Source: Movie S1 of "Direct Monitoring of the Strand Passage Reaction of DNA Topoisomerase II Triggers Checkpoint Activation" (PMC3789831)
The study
The authors deplete topoisomerase II (Top2) from yeast cells held in G1, in some strains supply wild-type or mutant Top2, release the cells into the cell cycle, and measure how long they spend in G2/M.

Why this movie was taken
It illustrates the single-cell assay, in which spindle length is measured over time in individual cells. The yeast express GFP-tagged tubulin (Tub1-GFP), which marks microtubules and so the mitotic spindle; brighter means more labelled tubulin. Cells grow in a microfluidic chamber at controlled temperature (34°C in the methods) on a DeltaVision microscope. Single greyscale panel; cell outlines are not labelled. The methods give z-stacks every 2 min; the printed clock runs from 0 to about 1 h 34 min over 48 frames. Scale bar is marked 5 (unit not printed, probably µm). The caption does not give the TOP2 genotype or say whether Top2 was depleted here.

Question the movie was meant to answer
How do the shape and length of the Tub1-GFP structures in individual cells change over time, and when?

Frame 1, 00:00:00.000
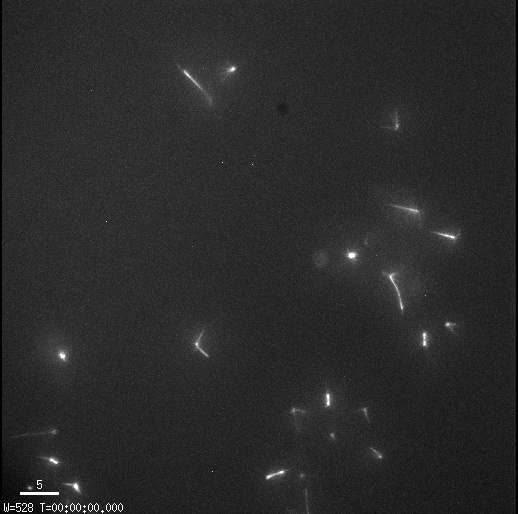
Each budding yeast cell builds its microtubules from spindle pole bodies (SPBs) embedded in the nuclear envelope, which stays closed through mitosis. In G1 a single SPB sends microtubules into the cytoplasm. After duplication, the SPBs separate and a short bipolar spindle forms. It holds a fairly constant length while sister kinetochores come under tension, then elongates through the bud neck in anaphase once securin is degraded and cohesin cleaved. Top2 removes the intertwines between sister DNAs, so the assay asks how long cells hold the short spindle, a readout of G2/M duration, when Top2 is missing or altered. This movie's genotype and Top2 status are not given.

Tub1-GFP shows that these cells are not at one stage. Several hold compact, bright bars about 2–2.5 µm long (taking the scale as µm), the dense overlapping microtubules expected of preanaphase spindles. Others have a weak focus with one or two thin arms, most likely a single SPB or unseparated pair with cytoplasmic microtubules. Two thin structures of about 4.5–5.5 µm, one curved with astral microtubules fanning from its end, are probably anaphase spindles. The compact bright spots could be very short spindles or spindles seen end-on. One frame cannot tell whether any short spindle is delayed.

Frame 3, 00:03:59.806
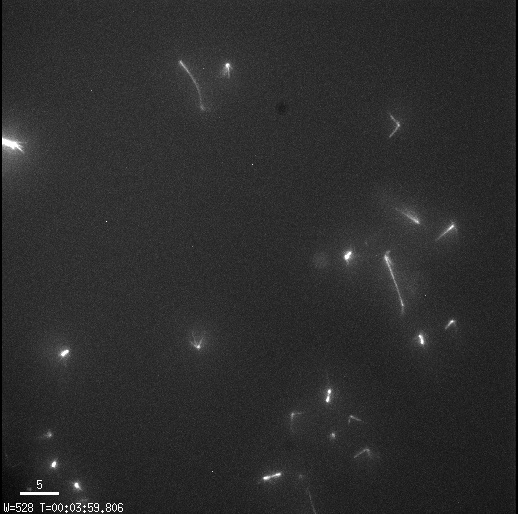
Two cells are in anaphase, so the earlier "probably" can be dropped for both. In the curved spindle, the poles move from about 4.5 to 5.6 to 7 µm apart, roughly 0.6 µm/min. One pole stays nearly fixed, and the spindle straightens as it lengthens. The other spindle grows more modestly, from about 5.7 to 7 µm, while thinning and bowing. In budding yeast, kinesin-5 motors slide overlapping midzone microtubules apart while their plus ends grow; dynein pulling on astral microtubules may help here, but this movie cannot separate those forces.

The clearest short spindles stay near 2 µm, and one now resolves into two bright ends, as expected where kinetochore microtubules cluster near the poles before anaphase. Others tilt, so their small apparent length changes are not reliable. Four minutes is too brief to call any of them delayed.

Single foci repeatedly swing, lose and regain their arms, consistent with dynamic cytoplasmic microtubules. An intensely labelled splayed bundle appears at the edge, probably in a cell carried in by flow.

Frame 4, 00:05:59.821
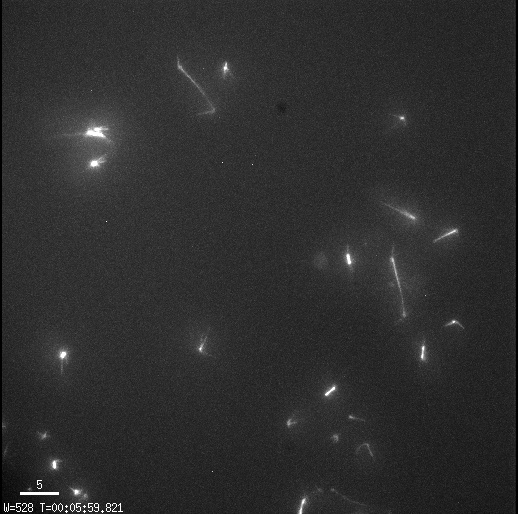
Both anaphase cells still have intact spindles, but elongation has slowed. The fan-ended spindle goes from about 7 to 7.5 µm. The other's poles move from roughly 6.7 to 7.2 µm apart, and much of that is its bow straightening, with little real growth along its length. In budding yeast, anaphase B usually has a fast phase followed by a slower one, which this could be, though one interval and spindle tilt leave that uncertain. Astral microtubules now extend from both poles of the straightened spindle, one at a sharp angle, so cortical pulling could help reorient it.

Short spindles rotate and shift but do not clearly elongate. One near the lower centre turns by about 50° while staying near 1.5–2 µm, consistent with astral microtubules positioning a preanaphase spindle.

The intensely labelled cell material has moved about 10 µm into the field as two separate arrays, supporting transport by flow. A lower short spindle is missing from its old place, but a bar has appeared nearby at the edge, so displacement is likelier than disassembly.

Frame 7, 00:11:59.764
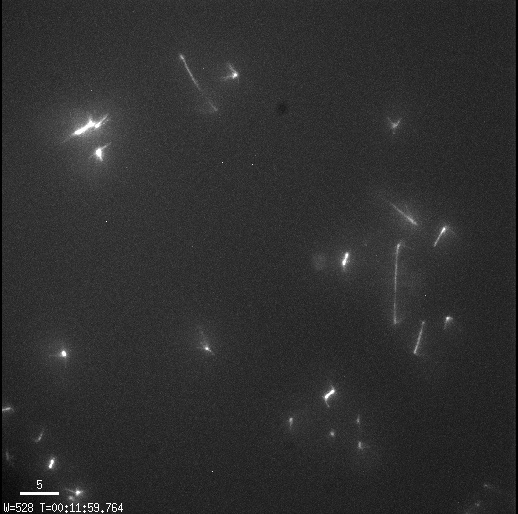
One more cell has entered anaphase, giving the assay a usable transition: its preanaphase spindle holds about 2 µm until near minute 8, then reaches about 2.7 µm at minute 10 and 4 µm by minute 12. The accelerating lengthening, with a thinner, dimmer body, fits securin degradation and cohesin cleavage, which free the poles to slide apart. Its time in G2/M is unknown because it was already bipolar at the start.

The fan-ended spindle resumes elongation, from about 7.5 to 9.9 µm, mostly early in the interval, so my earlier hint of a final slow phase was premature. The other anaphase spindle gains only about 1 µm. Both remain continuous, with no sign of disassembly or mitotic exit.

Neighbouring short spindles rotate but stay near 1.5–2 µm with bright ends, so cells enter anaphase independently. An arched cytoplasmic microtubule shrinks back to its focus, probably by depolymerisation. The intensely labelled arrays now stay put and re-form bundles, suggesting their microtubules remain dynamic.

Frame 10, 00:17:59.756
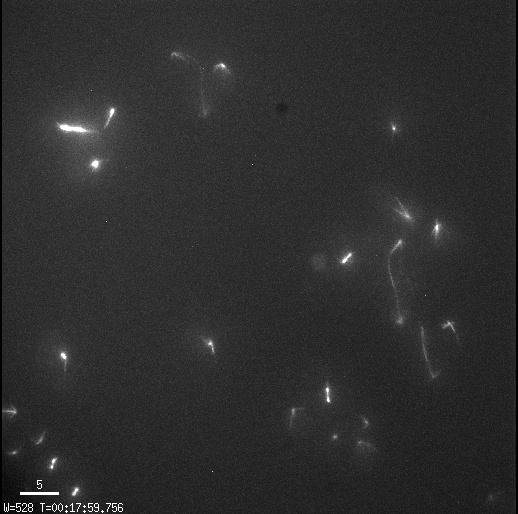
The newest anaphase cell is still driving its poles apart: they go from about 4 µm to 5 µm at minute 14 and 6.7 µm at minute 16, roughly 0.7 µm/min. After that, pole separation stalls and the spindle bows slightly.

The two older spindles buckle. The fan-ended one keeps its poles about 10 µm apart and bends near one pole, so its length along the curve reaches about 10.8 µm. The other's poles first move out from about 8.4 to 9.4 µm by minutes 14–16, then draw back to about 8.8 µm as the spindle kinks sharply and becomes very faint at the bend. Buckling fits midzone sliding and growth continuing after the poles reach the ends of mother and bud, though cortical pulling on one pole could also bend the shafts. The faint bend could be early midzone disassembly at mitotic exit, or that part leaving focus; separated half-spindles are not yet clear.

The clearest short spindles rotate but stay near 1.5–2 µm, so no further cell has clearly entered anaphase. The splayed cytoplasmic microtubules at single foci, and the intensely labelled arrays, keep remodelling.

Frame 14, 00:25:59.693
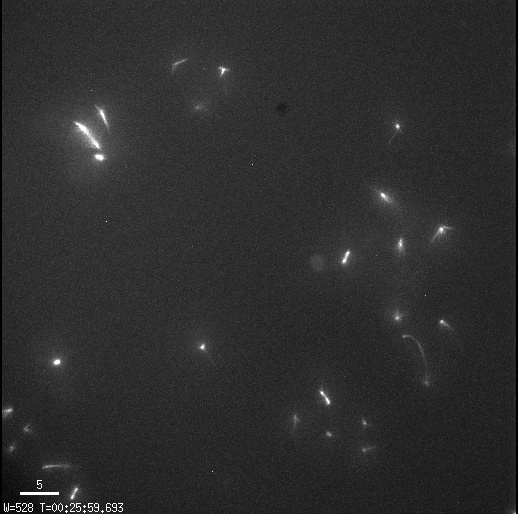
Two cells now leave mitosis by taking their anaphase spindles apart. In the kinked spindle, the faint bend becomes a gap by minute 20 and each half shrinks toward its pole by minute 22, so last interval's faintness was probably early breakdown. The fan-ended spindle bows further but stays continuous at minute 20, then is only two well-separated polar arrays by minute 22. In budding yeast, mitotic exit brings loss of midzone crosslinkers and depolymerisation from plus ends, which fits this abrupt change. The separated SPBs now swing short arms, resembling G1 cytoplasmic arrays; cytokinesis itself is not visible.

The third anaphase spindle remains intact and resumes elongation: its poles move from about 6.5 to 8 µm apart by minute 24. It then bends sharply, bringing the poles back to about 6.6 µm while the curve still measures about 7.3 µm, so the shaft is buckling, with some of the apparent shortening probably tilt.

A fourth cell, at the lower left, enters anaphase: its spindle goes from about 1.5–2 µm to 3.5–4 µm, mostly after minute 24, and dims. Its brightest neighbours rotate but remain near 1.5–2 µm, still preanaphase.

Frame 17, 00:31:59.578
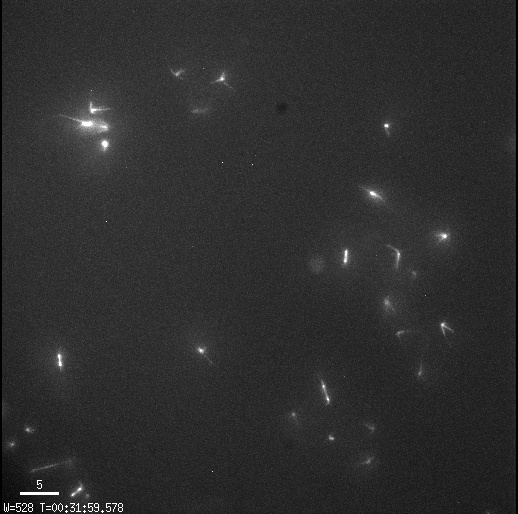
The third anaphase cell now leaves mitosis. Its bowed spindle kinks more sharply but stays continuous through minute 30, then by minute 32 is two separated polar arrays with short arms. It began elongating around minutes 8–10, so this cell spent roughly 20–24 minutes between anaphase onset and spindle breakdown. The abrupt collapse after buckling repeats the first two, fitting midzone disassembly at mitotic exit.

The fourth cell continues anaphase B, from about 3.5–4 to 5.5 µm, and its spindle dims as it lengthens. The lower-central spindle reaches about 2–2.5 µm and thins between its bright poles. This may be anaphase onset, but tilt and an aligned astral microtubule make that uncertain.

The compact focus at the left, only about 1 µm across through minute 26, opens into a bar of about 1.4 µm at minute 28 and 1.7 µm with two bright ends by minute 32. After so long as a focus, separation of its SPBs into a bipolar spindle is likelier than an end-on spindle merely tilting into view, though tilt cannot be excluded. The spindle right of centre is still preanaphase near 2 µm. One upper single focus briefly bundles into a spindle-like bar, then splays three arms, showing that cytoplasmic arrays can mimic short spindles.

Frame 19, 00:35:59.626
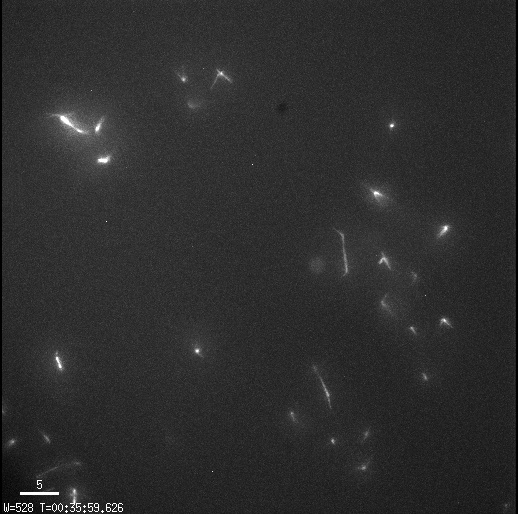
Two more cells enter anaphase close together. The spindle right of centre, still about 2 µm at minute 32, is already 3–4.5 µm by minute 34, the range depending on whether its faint tip is spindle or astral microtubule. It reaches about 5 µm between bent, astral-bearing ends by minute 36. Its Tub1-GFP dims along the shaft, as expected when kinetochore microtubules shorten and only a thin midzone bundle remains. The lower-central spindle lengthens from about 2.3 to at least 4 µm, so its earlier thinning was probably anaphase onset. If the bright spot near its lower end is the pole, the faint segment beyond is astral.

The fourth anaphase cell gains almost no pole separation (5.5–5.7 µm) and starts to bow, the shape that preceded breakdown in the first three cells, though its spindle remains continuous. The left spindle stays near 2 µm, still preanaphase. Among the intensely labelled arrays, one draws into a tapered bundle about 4 µm long and the compact spot opens into a short bar; their stage remains unclear.

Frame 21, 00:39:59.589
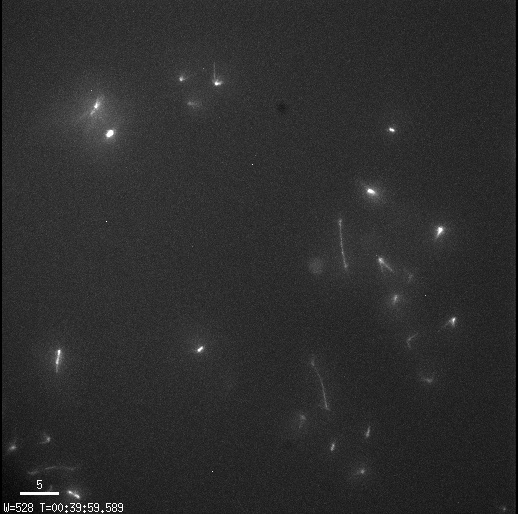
The two newest anaphase cells keep driving their poles apart. The spindle right of centre goes from about 5 to 6 µm, most of it early, then holds as a thin midzone bundle between two clear pole foci. The lower-central spindle reaches about 6 µm and bows, its poles now visible at both ends. The fourth anaphase cell bends near one end, then arches at about 5.5 µm with an uneven, faint shaft; breakdown cannot be called without separated halves.

The left spindle remains preanaphase: its body stays near 2 µm, and its fainter tail is probably astral. Several compact foci, including the central one, become bars of about 1 µm. They may be separating SPBs forming new short spindles, or existing spindles tilting into view.

Single-focus arms extend and retract within 2 minutes, again showing rapid cytoplasmic microtubule turnover. The intense tapered bundle thickens, then vanishes as its neighbours shift and blur, so movement or focus loss is likelier than mitotic exit.

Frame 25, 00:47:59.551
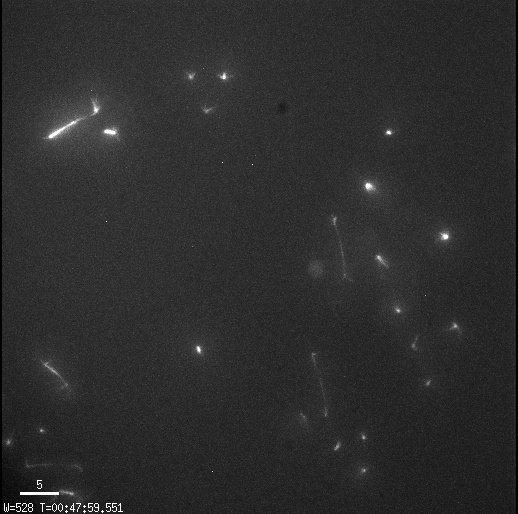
The left cell is the next to enter anaphase. Its spindle body is still near 2 µm at minute 42, reaches perhaps 3.5 µm at minute 44 (the faint tail may be astral), then spans about 4.3 µm as a dimmer, bent shaft, at first with one bright end.

The two other recent anaphase spindles have slowed. The one right of centre goes from about 6 to 7.5 µm, and the lower-central one, after bowing, straightens to about 8 µm, with astral microtubules at the poles. The fourth anaphase spindle arches, then straightens to nearly 7 µm and stays continuous, so its earlier bowing was not imminent breakdown. It has now been in anaphase for about 22–24 minutes, at or just beyond the third cell's time.

The central bar rotates but remains near 1 µm, probably a short preanaphase spindle. The intense bundle reappears by minute 42, supporting focus loss or movement over mitotic exit. It later becomes a long tapered array touching its neighbour, so its length is not reliable as spindle length.

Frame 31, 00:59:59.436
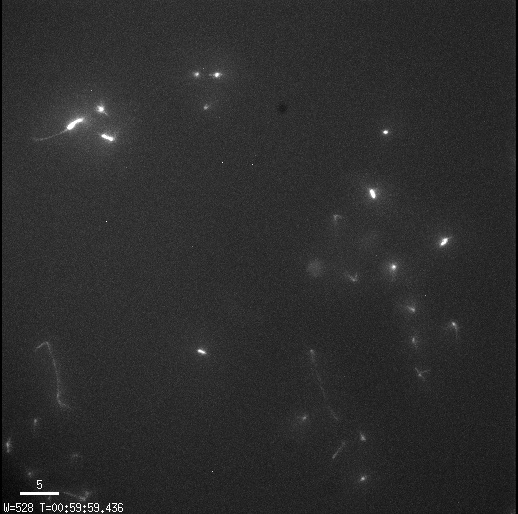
Two more cells leave mitosis as their anaphase midzones come apart. The fourth anaphase cell still shows a patchy shaft at minute 50 but only two dim polar arrays by minute 52. Its anaphase lasted roughly 26–28 minutes, longer than the third cell's 20–24. The spindle right of centre bends sharply near minute 54, straightens, then separates by minute 60, about 24–28 minutes after onset. Again, buckling alone does not predict immediate breakdown.

The left spindle lengthens quickly from about 4.3 to nearly 7 µm by minute 50, then more slowly; its hooked ends at minute 60 are probably astral microtubules. The lower-central spindle is fainter and patchy, perhaps starting to disassemble.

The central spindle remains near 1 µm, still preanaphase. At the upper right, a compact focus that earlier carried only splayed cytoplasmic arms becomes a bar of about 1.7 µm by minute 58, probably as its SPBs separate into a bipolar spindle. Near the lower-central cell, a short bar reaches about 2.7 µm and dims, possibly anaphase onset or an aligned astral microtubule.

The intense tapered bundle collapses within 2 minutes without leaving two separated halves, favouring a cytoplasmic array over an anaphase spindle.

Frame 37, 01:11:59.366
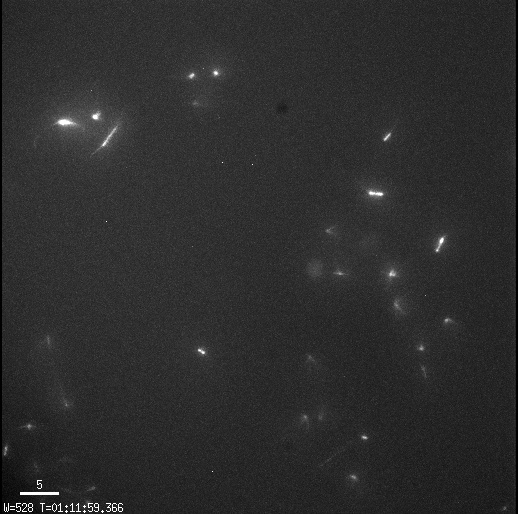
Two more cells leave mitosis by dismantling their anaphase midzones. The lower-central spindle, already patchy, becomes two separated polar arrays by minute 62, about 28–32 minutes after onset. The left spindle stays continuous but fades until minute 70, then leaves only two dim arrays by minute 72, also close to 30 minutes after onset. Fading probably reflects loss of midzone microtubules, with bleaching possibly contributing.

One intensely labelled bar is now probably an anaphase spindle: it holds near 2 µm, thins to about 2.5 µm by minute 70, then has a 3–3.5 µm body with a fainter, probably astral tail. Its tapered neighbour keeps splaying and re-bundling, as expected of cytoplasmic microtubules.

At the upper right, two short spindles settle near 1.8–2 µm and a compact focus becomes a bar of about 1 µm, consistent with bipolar assembly, though tilting could mimic it. The central spindle resolves into two foci but stays near 1 µm, still preanaphase. The bar near the lower-central cell keeps drawing out, from about 2.7 to 5 µm over roughly 14 minutes, and dims steadily. Such gradual thinning fits a slow anaphase in a weakly labelled cell, though no pole foci are resolved.

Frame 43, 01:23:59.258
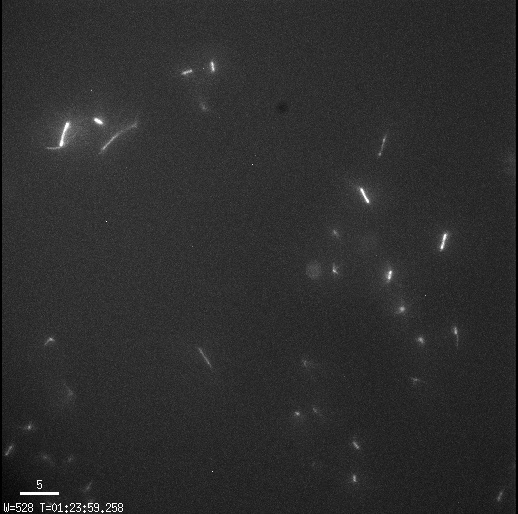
The central cell probably enters anaphase: its spindle, near 1 µm until about minute 72, rotates at 1.2–1.6 µm until minute 82, then becomes a dim, straight shaft of about 3 µm by minute 84. If the bar first seen near minute 40 was already bipolar, the short-spindle stage lasted roughly 42–44 minutes. In other budding yeast, bars under about 1.2 µm precede the 1.5–2 µm spindle and may belong to S phase (PMC2577889), so this span probably covers more than G2/M. Without the genotype or a control it cannot be called a Top2-dependent delay.

At the upper right, one spindle thins to two foci about 2 µm apart, possibly early anaphase; its two brighter neighbours stay near 2 µm. Three compact foci, including the upper pair, settle as bars of about 1.2–1.4 µm, consistent with bipolar assembly in a new cycle.

The intensely labelled anaphase spindle reaches about 5 µm by minute 74, pauses, then bows to nearly 6 µm. Its neighbour blurs and returns as a hooked 3 µm bar, its identity unresolved. The faint 5 µm shaft near the lower-central cell breaks into weak patches at minute 74 and is gone by minute 76, leaving at most a dim spot near one former end. After its slow lengthening since minute 58, this was probably a dim anaphase spindle coming apart.

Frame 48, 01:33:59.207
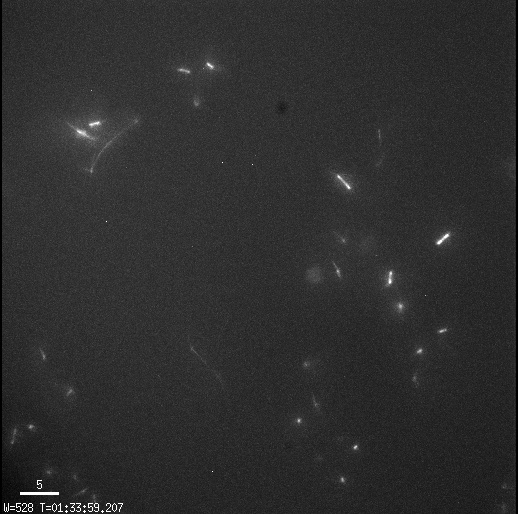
The central cell is now clearly in anaphase B, confirming the last note's "probably". Its spindle goes from about 3 to 6.5 µm by minute 88, roughly 0.8 µm/min, then holds near 6–6.5 µm as a faint shaft. After a long short-spindle stage, then, its elongation machinery still works at about the pace of the earlier cells.

The upper-right spindle with two foci is also in anaphase: it lengthens to about 3.3 µm at minute 86, 4.4 at 88 and 5 at 90 while fading. A gap lies in its shaft at minutes 92 and 94, either early breakdown or part of it leaving focus. The intensely labelled anaphase spindle grows from about 6 to nearly 9 µm, mostly between minutes 88 and 90, and ends bowed but continuous. None of the three has clearly exited mitosis when the movie ends.

The two brightest upper-right spindles rotate near 2.2–2.4 µm, still preanaphase. Just below, a bar of about 1.2 µm resolves into two bright ends nearly 1.7 µm apart, supporting bipolar assembly. It lies in one half of the fan-ended spindle's cell, which left mitosis at minute 22, so this half has probably started a new cycle while the other keeps a single focus. The intense neighbour vanishes, returns as a thick bar, then splays from one focus, favouring a cytoplasmic array that shifts in and out of focus.

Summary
Budding yeast build a short bipolar spindle between duplicated SPBs, hold it while sister chromatids biorient, then elongate it once cohesin is cleaved. Tub1-GFP shows asynchronous cells repeating this sequence. Two cells were in anaphase near the start. Others held short spindles of about 1–2.4 µm, then entered anaphase individually around minutes 8–10, 24, 30–34 (two cells), 42–44, 70–72 and 82–84 (two cells). A dim spindle near the lower-central cell probably did so around minute 58.

Clear cases elongated at roughly 0.6–0.8 µm/min, then slowed, reaching about 5–10 µm while the shaft thinned and often bowed. This fits midzone microtubules sliding and growing, though motors were not labelled. Seven spindles then broke into two polar arrays, around minutes 20–22 (two cells), 32, 52, 60, 62 and 72, consistent with mitotic exit; the dim one probably followed near minute 75. Their separated SPBs carried dynamic cytoplasmic microtubules. By the end some foci had become bars, consistent with bipolar assembly in a new cycle, while three elongated spindles remained without clear exit.

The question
Partly answered. Tub1-GFP structures pass from foci or short bars to long thin shafts, then abruptly to separated arrays, at different times in different cells. The third anaphase cell shows it best: about 2 µm until minute 8, 4 µm at minute 12, 6.7 µm at minute 16, two arrays by minute 32. Minutes 36, 60 and 94 show several stages side by side.

G2/M duration is less clear. Several cells form a bar during the movie and later elongate it: the left cell after about 14–16 minutes, the dim cell about 18, an intensely labelled cell roughly 22–34, and the central cell 42–44. Two bright upper-right spindles, formed near minutes 58–62, are still short at minute 94. Bars under about 1.2 µm may belong to S phase (PMC2577889), so these spans can exceed G2/M, and tilt limits lengths. Without genotype or controls, no Top2 effect can be judged.

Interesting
1. Sister SPBs may restart unequally. In the first two cells to exit, one array becomes a short bar by minute 94 while its partner remains a focus or diffuse array; in the third, neither clearly does. This would fit the longer G1 of smaller daughter cells (PMC2756959). Confidence is low to moderate, because there are two cells and tilt matters. Test with bud-neck and SPB markers plus lineage tracking.

2. Late spindles buckle, yet some straighten and persist. Midzone growth may continue after the poles meet the cell ends. The bending is clear; its cause is a guess. Test with a cell-outline marker, Ase1 imaging, laser cutting and dynein mutants.

3. The third cell spent about 20–24 minutes from anaphase onset to breakdown; four later cells took roughly 24–32, and the dim one perhaps only 16–18. This could be ordinary variation, light damage or, if Top2 was low, chromatin bridges delaying exit. Confidence in any trend is low with so few cells. Test with lower light doses, matched TOP2 controls, labelled histones and Cdc14 release.

